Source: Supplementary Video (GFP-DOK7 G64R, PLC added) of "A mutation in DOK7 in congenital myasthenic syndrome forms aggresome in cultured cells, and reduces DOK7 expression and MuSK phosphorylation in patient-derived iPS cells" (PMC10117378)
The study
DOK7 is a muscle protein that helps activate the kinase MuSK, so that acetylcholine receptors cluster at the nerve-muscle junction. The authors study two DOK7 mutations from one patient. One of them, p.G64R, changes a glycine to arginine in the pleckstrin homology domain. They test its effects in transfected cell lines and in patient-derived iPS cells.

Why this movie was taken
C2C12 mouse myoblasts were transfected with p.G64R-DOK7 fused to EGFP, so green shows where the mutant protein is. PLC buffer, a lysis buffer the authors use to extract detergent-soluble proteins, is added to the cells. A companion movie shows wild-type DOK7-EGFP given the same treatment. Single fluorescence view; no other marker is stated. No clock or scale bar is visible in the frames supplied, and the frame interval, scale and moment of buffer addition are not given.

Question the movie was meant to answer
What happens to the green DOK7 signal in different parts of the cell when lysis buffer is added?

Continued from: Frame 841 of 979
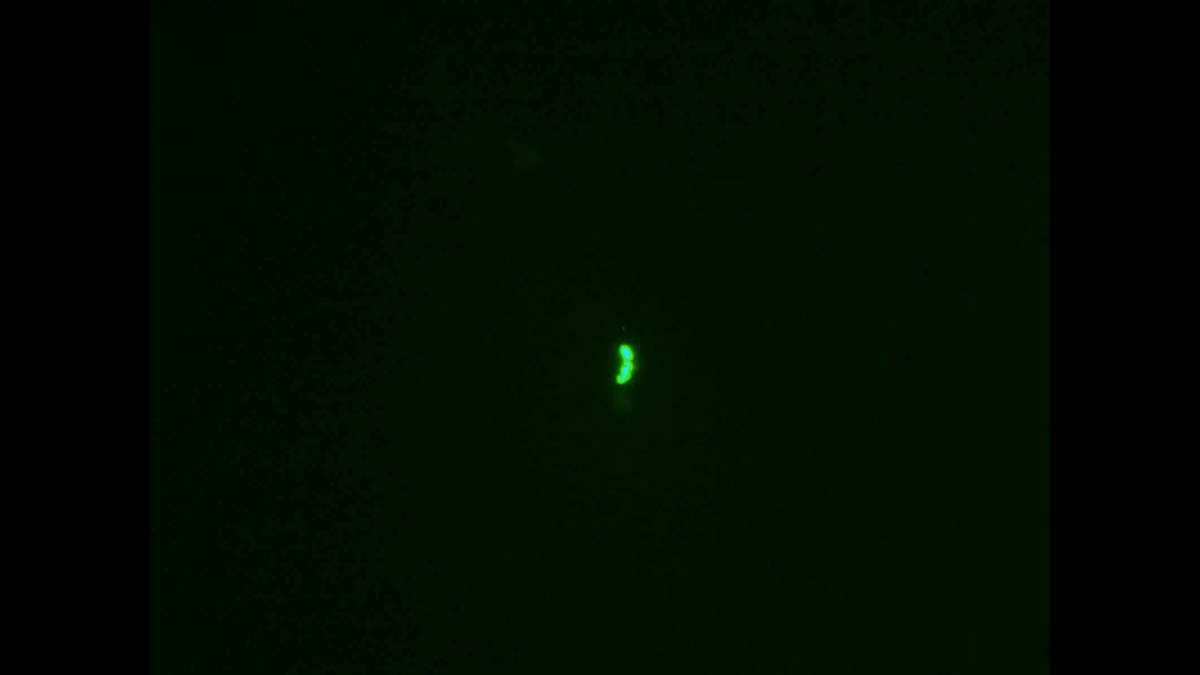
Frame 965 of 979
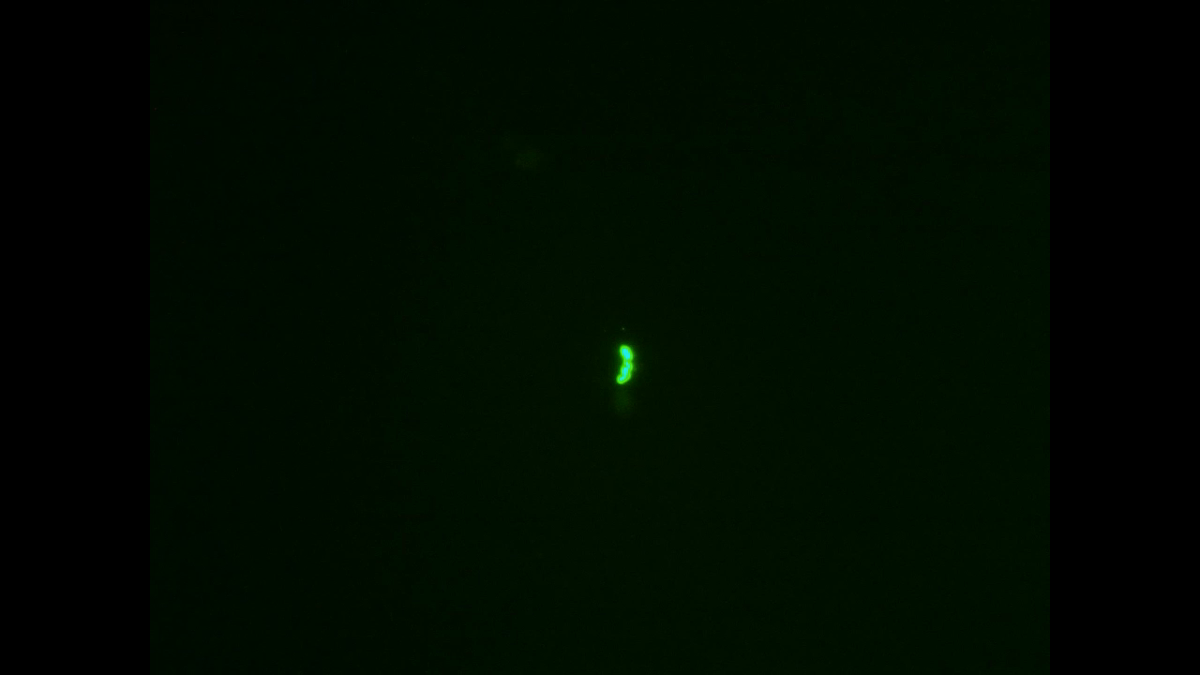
The extracted myoblast ends this longer wait still holding its resistant DOK7-EGFP: the perinuclear crescent keeps its length, curve and position, its clumps stay joined, and the tiny spot beyond its upper end has not moved. The clipped core is slimmer and pinched at the bridge again, partly because the previous view was smeared by compression. Its unclipped outline also falls by about two to three percent over the interval, gradually enough to be slow loss of protein or mild bleaching.

The shoulder on the outer side of the lower clump is distinct again, which strengthens the case for a small attached clump. The faint lobe is a smooth, edgeless haze, more like sparse protein left in an extracted remnant than a sealed bleb, though out-of-focus material could look similar.

Near the movie's end, the mutant protein has therefore shown two behaviours: a cytoplasmic pool that escaped quickly and a perinuclear pool that resisted the buffer. Aggregation explains the second well, but cytoskeletal anchoring remains possible, and linking it to G64R needs comparison with wild type.

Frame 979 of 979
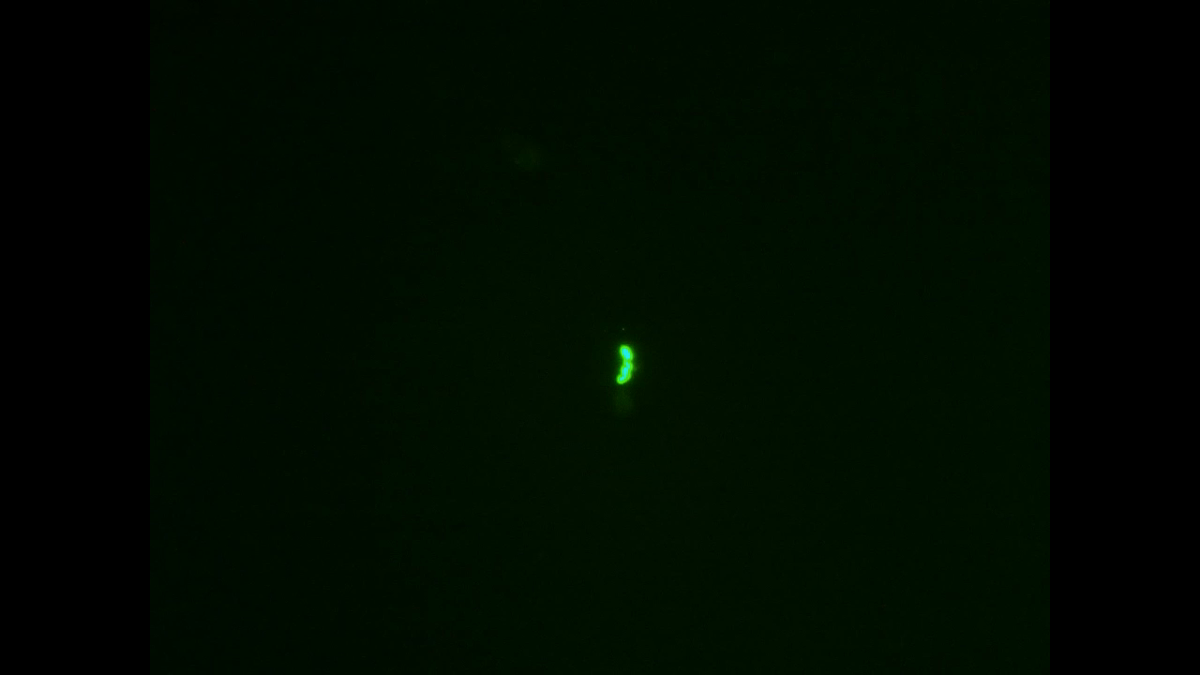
The extracted myoblast did not visibly change as the movie ends: its perinuclear DOK7-EGFP deposit keeps the same length, curve and position, with its clumps joined at the narrow bridge and the small shoulder still attached. The tiny spot and faint lobe look slightly dimmer, but no more than they have flickered before, and the medium shows no new release.

The mutant protein therefore finishes in a resistant perinuclear remnant, long after the cytoplasmic pool escaped. Both pools carried the same fusion protein in one cell, so what differed was probably its physical state or binding partners. Misfolded DOK7 packed into inclusions is a good candidate, though binding to detergent-resistant cytoskeleton would also fit. If such trapping occurs in muscle, it could leave less DOK7 to activate MuSK, but that is a guess: this is one overexpressing cell, the clipped core hides how much protein stayed, and no MuSK signalling is shown.

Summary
This myoblast held mutant DOK7-EGFP in two pools that responded differently to lysis buffer. In muscle, DOK7 acts beneath the plasma membrane to bring MuSK kinases together. Here, at frame 1, one pool filled the cytoplasm and largely spared the nucleus, while the other formed a lumpy crescent beside the nucleus. Both persisted to frame 103, when a slightly longer, rounder lobe hinted at stress. From about frame 109 the cell became permeable: DOK7 left the process and thin edges first, then the area around the nucleus, and most had gone by about frame 155. A plume outside the cell spread over its neighbours and cleared. While the cytosol emptied, the crescent slid toward the nucleus by about a sixth of its length. From frames 227 to 979 it stayed, with similar length and curve and no fragments leaving, but its unclipped outline slowly slimmed, losing about a fifth of its signal, mostly before frame 450. Aggregated DOK7, or DOK7 on a detergent-resistant scaffold, would behave this way; slow loss, bleaching and fading haze could each explain the slimming. Frame numbers cannot be converted to time, because the interval is unknown.

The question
The cytoplasmic DOK7 signal is lost quickly, while the perinuclear crescent largely resists extraction. Frames 1 and 103 show both pools; by frame 227 the diffuse pool has almost gone, and frames 383, 595, 791 and 979 show the crescent remaining. In the companion wild-type movie, several cells hold DOK7-EGFP diffusely with no comparable crescent, lose it one after another, and end as a faint blur with no compact residue, although a sharp speck in the same view stays in focus. This supports linking the resistant deposit to G64R, but the mutant evidence is one cell. The movie answers where signal is lost or kept in that cell, but only partly how completely and why: the clipped core hides moderate loss, buffer addition is not marked, and aggregation cannot be separated from cytoskeletal binding. Many mutant and wild-type cells at matched expression are needed.

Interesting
First, the deposit looks like packed clumps joined by a thinner bridge beside the nucleus (frames 791 and 979), with a tiny separate spot already present before lysis. It could be an aggresome, where misfolded proteins gather along microtubules; a mutant Tks4 protein forms such detergent-insoluble, vimentin-caged deposits (PMC4504077). Confidence is moderate for clumps, low for aggresome. Test with unsaturated imaging, ubiquitin, vimentin and γ-tubulin staining, and nocodazole during deposit formation.

Second, the same fusion protein was both extractable and resistant in one cell (frames 103 and 227). DOK7 may condense above a threshold concentration. Confidence is high for two behaviours, low for a threshold. Test by FRAP before lysis and by graded expression.

Third, the crescent, tiny spot and faint lobe all shifted toward the former nuclear side, mostly between frames 109 and 227, while neighbouring cells stayed still. This rules out simple sample drift. A connected cytoskeletal remnant may have contracted or settled as the cytosol left, or medium flow may have pushed it. Confidence is high for the shift, low for its cause. Test with actin and vimentin markers during lysis.

